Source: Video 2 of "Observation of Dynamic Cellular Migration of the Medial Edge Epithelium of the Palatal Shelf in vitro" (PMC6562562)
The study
The authors culture single, unpaired palatal shelves dissected from E14.0 mouse embryos, without the opposing shelf, and film the epithelium on the medial edge, the surface that would normally meet the other shelf during formation of the secondary palate.

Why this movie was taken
It is a closer view of the medial edge epithelium in an explant for which no drug treatment is stated. The mice carry K14-GFP (GFP under the Keratin14 promoter), so epithelial cells are green; the underlying mesenchyme is not labelled. Single panel, widefield fluorescence, looking onto the medial edge. Images were taken every 10 min for 8 h; the printed clock runs from 0:00 to 8:00 (h:min). Scale bar 50 µm. The movie was probably made from z-stacks with the 0.75 NA objective (38 planes, 6 µm steps). The time in culture at clock 0:00 is not stated, and the oral, nasal, anterior and posterior sides are not marked in the frames.

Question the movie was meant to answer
How do the GFP-labelled epithelial cells on the medial edge behave over 8 h, and does their arrangement change?

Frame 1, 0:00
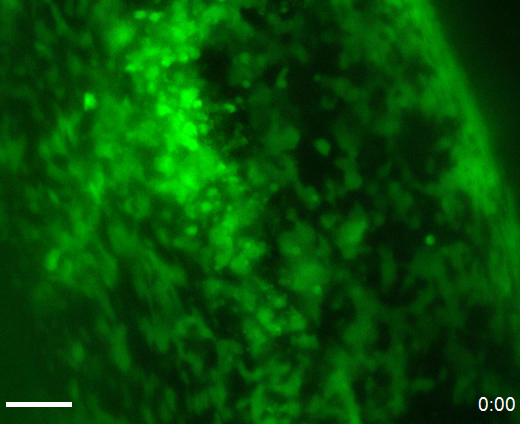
The medial edge epithelium of this palatal shelf is already uneven, thick along one ridge and thin or broken beside it. K14-GFP marks its keratinocytes, which lie over unlabelled mesenchyme. In the embryo, flattened periderm covers the basal cells and is thought to be shed just before the shelves meet (PMC4388528); the opposing epithelia then adhere and form a midline seam. The seam must be cleared so that mesenchyme becomes continuous; migration, extrusion and apoptosis have all been proposed from other work. Here there is no partner shelf, so the experiment asks what the epithelial cells do without contact, and whether they rearrange or uncover the mesenchyme by themselves.

At the start, cells form an irregular network of small islands and strands around GFP-poor gaps, several of them wider than a cell. Only the darkest gaps approach the level outside the explant. Those may already expose mesenchyme, but most could still hold thin, weakly expressing or out-of-focus epithelium. Along one ridge the cells crowd into a strongly fluorescent heap, with rounded bodies and small fragments at its border. That fits cells piling up, and some probably extruding or dying, but no death marker is present. Beyond the heap, on the side away from the gaps, many cells are elongated, perhaps aligned by tension or migration. The continuous band at the explant's margin is partly epithelium viewed edge-on, which strengthens its signal. One frame cannot show movement.

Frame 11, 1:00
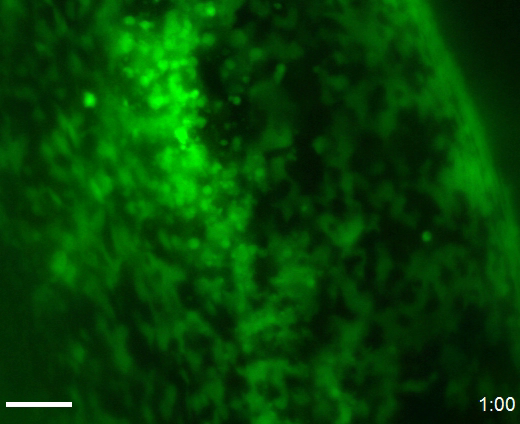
The epithelium is rearranging within an hour, fastest along the heap and the neighbouring gap. Cells beside the gap move about 5 µm toward the heap and the sheet beyond follows by about 3 µm, including the isolated rounded cell near the outer margin, while the bright cell on the opposite flank stays put. This is therefore a gentle convergence on the heap rather than drift of the whole explant. The heap's lower part, which spread toward the gap as a wedge, has narrowed, while GFP-poor space has extended beside it. Farther down, small islands have partly joined into more continuous strands with a new gap between them. This fits cells pulling together through adhesion and actomyosin contraction, probably combined with crawling; tilting of the tissue or a change in focus could contribute.

At the heap's border, beads appear beside a very bright cell by 0:30 and persist in changing positions, suggesting blebbing or fragmentation, perhaps during extrusion. Within the gap, one tapered cell becomes a short, rounded rod, and another lone cell narrows and dims, so these cells are changing shape or depth, not demonstrably dying. The margin stays stable.

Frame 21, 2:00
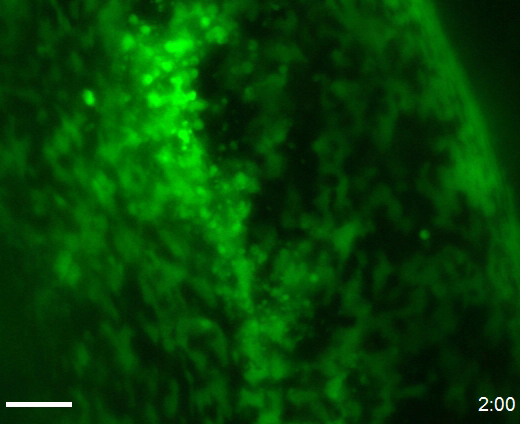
The epithelium is consolidating its scattered cells into a continuous cord, mostly by 1:30. The heap's lower end tapers into a narrow strand that now runs, with few interruptions, into the island below. A cluster lying at the gap's edge at 1:00 has been drawn against the heap's lower flank, and the adjacent GFP-poor space has become broader and cleaner. Around 1:30 cells in this wedge are elongated along the cord, as expected if they are under tension or crawling along it. Cell-cell adhesion with actomyosin contraction probably gathers them; no partner shelf is present to trigger this.

The heap itself stays in place, and its very bright cell keeps reshaping with beads around it, so that cell is not cleared within the hour. New small GFP beads appear over the lower island by 2:00, suggesting that blebbing or shedding is spreading along the cord, although sharper focus could reveal them. Within the gap, the rod-shaped cell and the faint epithelial patch dim, through loss of GFP or a change in depth. The outer margin remains stable.

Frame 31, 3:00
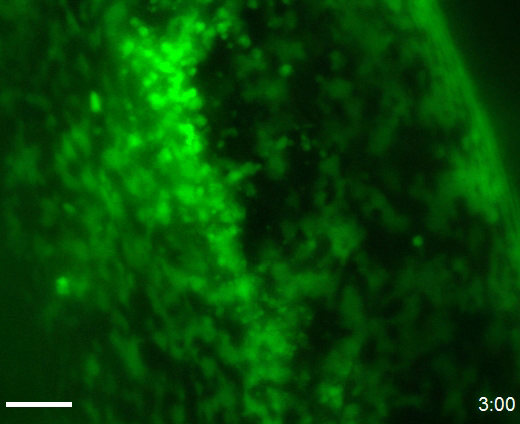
The epithelium is now converging on the heap and cord faster than before: its two flanks, which closed by only 3-5 µm in each earlier hour, come roughly 10 µm closer. The lone rounded cell in the gap and the bright cell on the opposite flank both move inward, about 5 µm each. The explant's margin shifts about 3-5 µm in the same direction as the near flank, so some of that flank's movement is explant movement. The far flank moves the opposite way, however, so drift cannot explain the closing, though tissue bending could. Actomyosin contraction, crawling or both probably drive this.

The cluster drawn to the heap's flank is separating: most of it merges into the cord, while one or two cells stretch into a spindle bridging toward the gap, as expected of cells still attached while neighbours retract. On the cord's other side a GFP-poor patch deepens, so thinning now occurs on both sides. Below, the link to the island stays beaded and less compact.

On the outer flank a diffuse cell condenses into a compact bright body by 3:00, and rounded cells and fragments appear in the gap from 2:30. These suggest rounding, perhaps extrusion or death, though refocusing could contribute.

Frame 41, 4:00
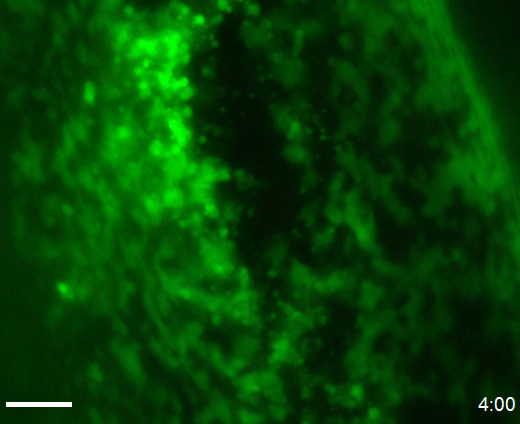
The epithelium stops converging and pulls apart along the gap, uncovering a broad zone whose GFP falls to the level outside the explant, so it is probably bare mesenchyme. The far side reverses direction at about 3:20-3:30 and retreats at roughly 15 µm per hour; the heap's edge follows the opposite way by about 6 µm, partly with its whole flank. At mid-heap the gap grows from roughly 30 to 55 µm, fastest after 3:40. The explant also slides about 8 µm lengthwise, but that cannot part the two sides. The bridging spindle shortens into the heap's flank by 3:30, as the reversal begins. This resembles two contractile sheets recoiling once their links fail, though crawling or bulging mesenchyme could also part them.

The cord is no longer one convergence line: its link to the lower island breaks, leaving scattered beads as the island moves about 10 µm with the far side. Cells on the heap's side stretch into oblique strands, as expected under tension.

The lone rounded cell vanishes by 3:10. It may have been loosely attached and shed, or left focus; the sheet around it had also moved inward, so the earlier convergence does not rest on that cell.

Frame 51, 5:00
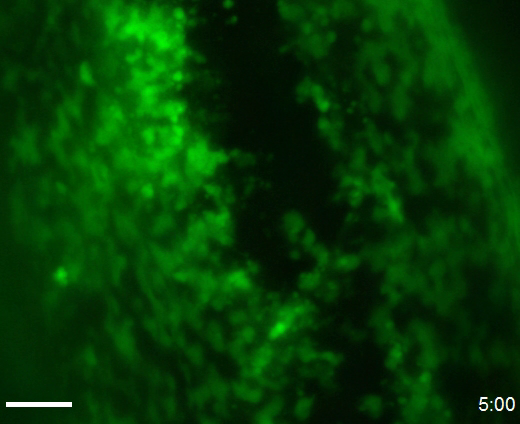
The epithelium keeps uncovering what is probably bare mesenchyme, and the opening is now lopsided: cells on the far side retreat about 20 µm while the heap's edge moves only a few, widening the gap at mid-heap from about 55 to 80-90 µm. The retreat is speeding up, to about 25 µm per hour by 5:00, instead of decaying like a snap, so sustained contraction, collective crawling or bending of the shelf now explains it better than recoil alone. Both sides also slide about 15-20 µm lengthwise together, probably explant movement, which cannot account for the separation.

Below, a second GFP-poor cleft deepens between the lower island and the outer strands. The island now stays on the heap's side, so its earlier movement with the far side did not last. Between the two openings, a wedge attached to the far side lengthens into the gap, then resolves into a beaded chain by 5:00, as if cell contacts were giving way under stretch.

The heap dims and its border beads thin out; shedding or defocus could do this.

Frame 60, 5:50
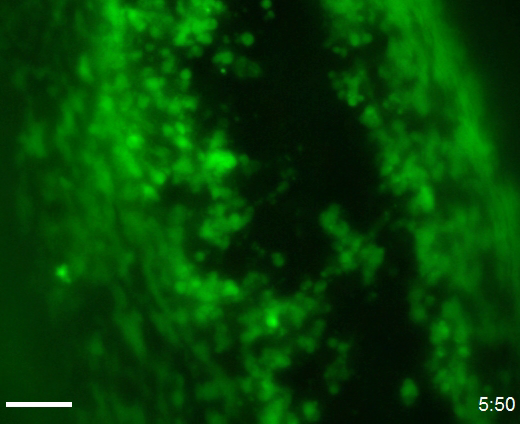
The epithelium is now breaking into separate clusters as its last bridges across the gap give way. The beaded chain loses its broad attachment to the far side by 5:20, joining the two openings into one long, probably bare, tract. The chain's cells bunch into an island that moves about 20-30 µm after the retreating far side. Thin beaded strands still link it to that side and to the lower island, so it is probably being towed, though crawling is possible.

The far side again does most of the separating, retreating another 20-30 µm. Because the outer margin barely moves, its cells occupy a narrower band and fluoresce more strongly, as expected if the sheet compacts or tilts edge-on.

The heap loosens, mainly after 5:30, into rounded cells with new spaces between them. Its bright edge cluster moves about 15 µm into the gap, which weakens the two-sheet recoil explanation. Lost adhesion could produce this; sharper focus may exaggerate it, and death remains unproven.

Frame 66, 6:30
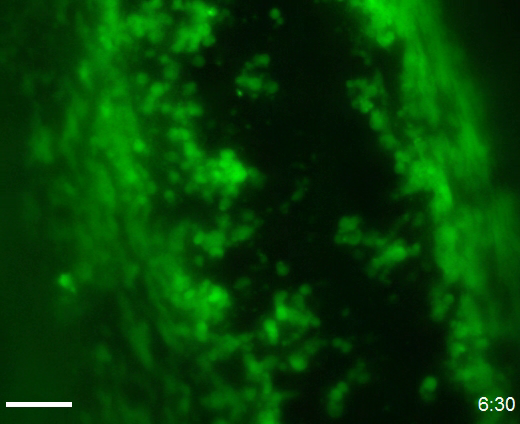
The epithelium is now separating at a finer scale, down to small clusters and cells. The island in the gap loses its beaded link to the lower island by 6:00. Its main part then stretches into a spindle pointing at the far side, while a rounded cluster lags behind on a thin bridge. The spindle's tip advances about 25 µm while the far edge retreats only about 15 µm. Passive towing alone, as suggested earlier, therefore fits less well; shortening links or active crawling probably contribute.

The lower island compacts by 6:10, possibly recoiling after release, then opens into strands by 6:30.

The far side is splitting too: its outer cells draw into a narrower, more strongly fluorescent band, leaving a lagging row of cells behind a new GFP-poor slit. Here contraction seems to outcompete adhesion, although tilting could strengthen the signal.

At mid-heap the gap hardly widens, because the heap's edge shifts the same way, partly with whole-explant movement. The heap keeps loosening into clumps without clear evidence of death.

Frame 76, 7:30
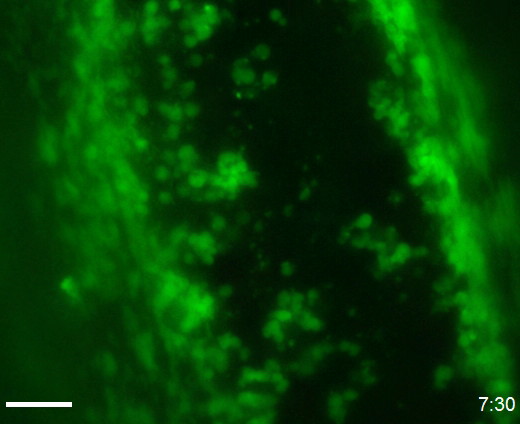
The epithelium is now settling into two retracted flanks, with islands of rounded cells stranded between them, and the parting slows sharply: the far side, which was retreating at more than 20 µm per hour until about 6:20, covers only about 5-12 µm in this hour. The island in the gap loses its faint oblique strand toward the far side by 7:00. It then almost stops, advancing only about 2-4 µm in the hour while the nearby edge retreats about 10 µm, and its spindle shortens. Towing through links therefore regains support over the active crawling suggested earlier, though crawling may simply have paused.

On the far side, the lagging row bunches into a compact cluster and draws against the main band. The slit between them narrows without closing; contraction through surviving contacts probably reeled these cells in.

The heap side loosens further. Strands break into single round cells with clear spaces between them, and the lower cluster pulls about 10 µm away from the gap. These cells probably lose adhesion and spreading; better focus may sharpen them. Most keep their GFP, so lysis is unlikely, but early apoptosis cannot be excluded.

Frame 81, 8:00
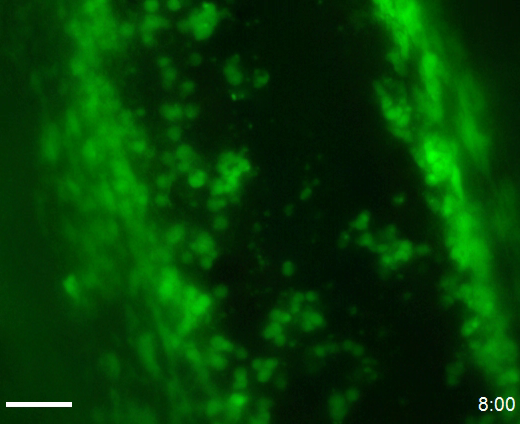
The epithelium keeps parting, but very slowly, and its loose strands are becoming single cells. The far edge retreats about 2-6 µm, most at the lagging cluster, while the island in the gap moves only about 2 µm, keeping its shape. With its visible links gone, this fits towing better than steady crawling. The slit behind the lagging cluster is still open, so these cells have not fully rejoined the main band.

On the heap side, a strand of the lower group breaks into rounded cells by 7:40, and the heap's edge cluster loses its bridge to a neighbouring cell by 7:50. Adhesion or spreading is probably failing. Near the heap's upper end, one round cell and a nearby pair disappear by 7:50, through shedding or leaving focus.

Over 8 h, this unpaired epithelium went from a broken network to two flanks around a probably bare tract. Opposing-shelf contact was therefore not needed for this rearrangement, although contraction, crawling, tissue bending and cell loss remain unseparated.

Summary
K14-GFP keratinocytes over unlabelled mesenchyme form a sheet whose shape depends on cell adhesion, tension and movement. At 0:00 this sheet was already thin or broken in places, with a crowded heap along one ridge. Both flanks crept toward the heap during the first 3 h, and by 2:00 scattered cells had gathered into a cord running from it. The cord did not last: the far side reversed direction at about 3:20-3:30, the cord's links broke by 4:00, and a tract opened whose GFP fell to the level outside the explant, so it is probably bare mesenchyme. The far side's retreat sped up from about 15 to nearly 30 µm per hour between 5:00 and 6:00. The tract was roughly 80-90 µm wide at mid-heap by 5:00, and openings merged around 5:20 as bridges failed. After 6:20 the retreat slowed to 10 µm per hour or less.

From 5:30 the heap loosened into rounded cells and clumps. By 8:00 two more coherent bands of epithelium flanked a tract littered with these cells, about 130 µm wide from the heap's remnant to the far edge and nearer 200 µm between the bands. Sustained contraction or collective migration with failing contacts probably drove this, but shelf bending and shedding also remain possible. No opposing shelf was present.

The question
The epithelial cells pull together locally, then retreat from the middle of the medial edge, leaving stranded clusters and single cells. Their arrangement changes from a broken network (0:00), through a transient cord (2:00), to a wide opening (5:00) and separated flanks (6:30, 8:00).

The movie answers clearly that the arrangement changes, and that contact with an opposing shelf is not needed for it. It answers only partly how cells behave: crawling, towing, tissue bending and loss are not separated. Bare mesenchyme is inferred, since it carries no label. The study's longer, lower-magnification movie shows a similar tract opening with stranded islands, so this explant is not unique. Whether it matches seam clearance in the embryo is unsettled: other authors found that removal patterns reported from unpaired shelves differed from those they saw in seams (PMC9188751).

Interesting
1. Two cell behaviours appear by 6:30: coherent bands with elongated cells, and loose rounded cells left in the tract. They may be basal cells and periderm, or adherent and detaching cells of one layer. The contrast is fairly certain, the identities a guess. Periderm markers (K6, K17), p63 and E-cadherin staining could test this.

2. Convergence into a cord preceded opening. Tension may build until links fail, or the order may be coincidental; my confidence is low to moderate. In the study's explant treated with the ROCK inhibitor Y27632, cells moved two to three times more slowly and no single wide tract opened, which supports a need for ROCK-dependent contractility or motility but does not tell them apart. Laser cuts across the cord and myosin imaging could.

3. Many stranded cells round up but keep GFP to 8:00, while beads surround the heap from early on. Cells also become rounder and separate in the ROCK-inhibited explant, so loosening may not depend on the retreat. Cells may lose matrix adhesion before dying, or survive detached; the rounding is fairly certain, their fate unknown. Live caspase and membrane-integrity reporters, integrin staining and longer tracking could distinguish these.

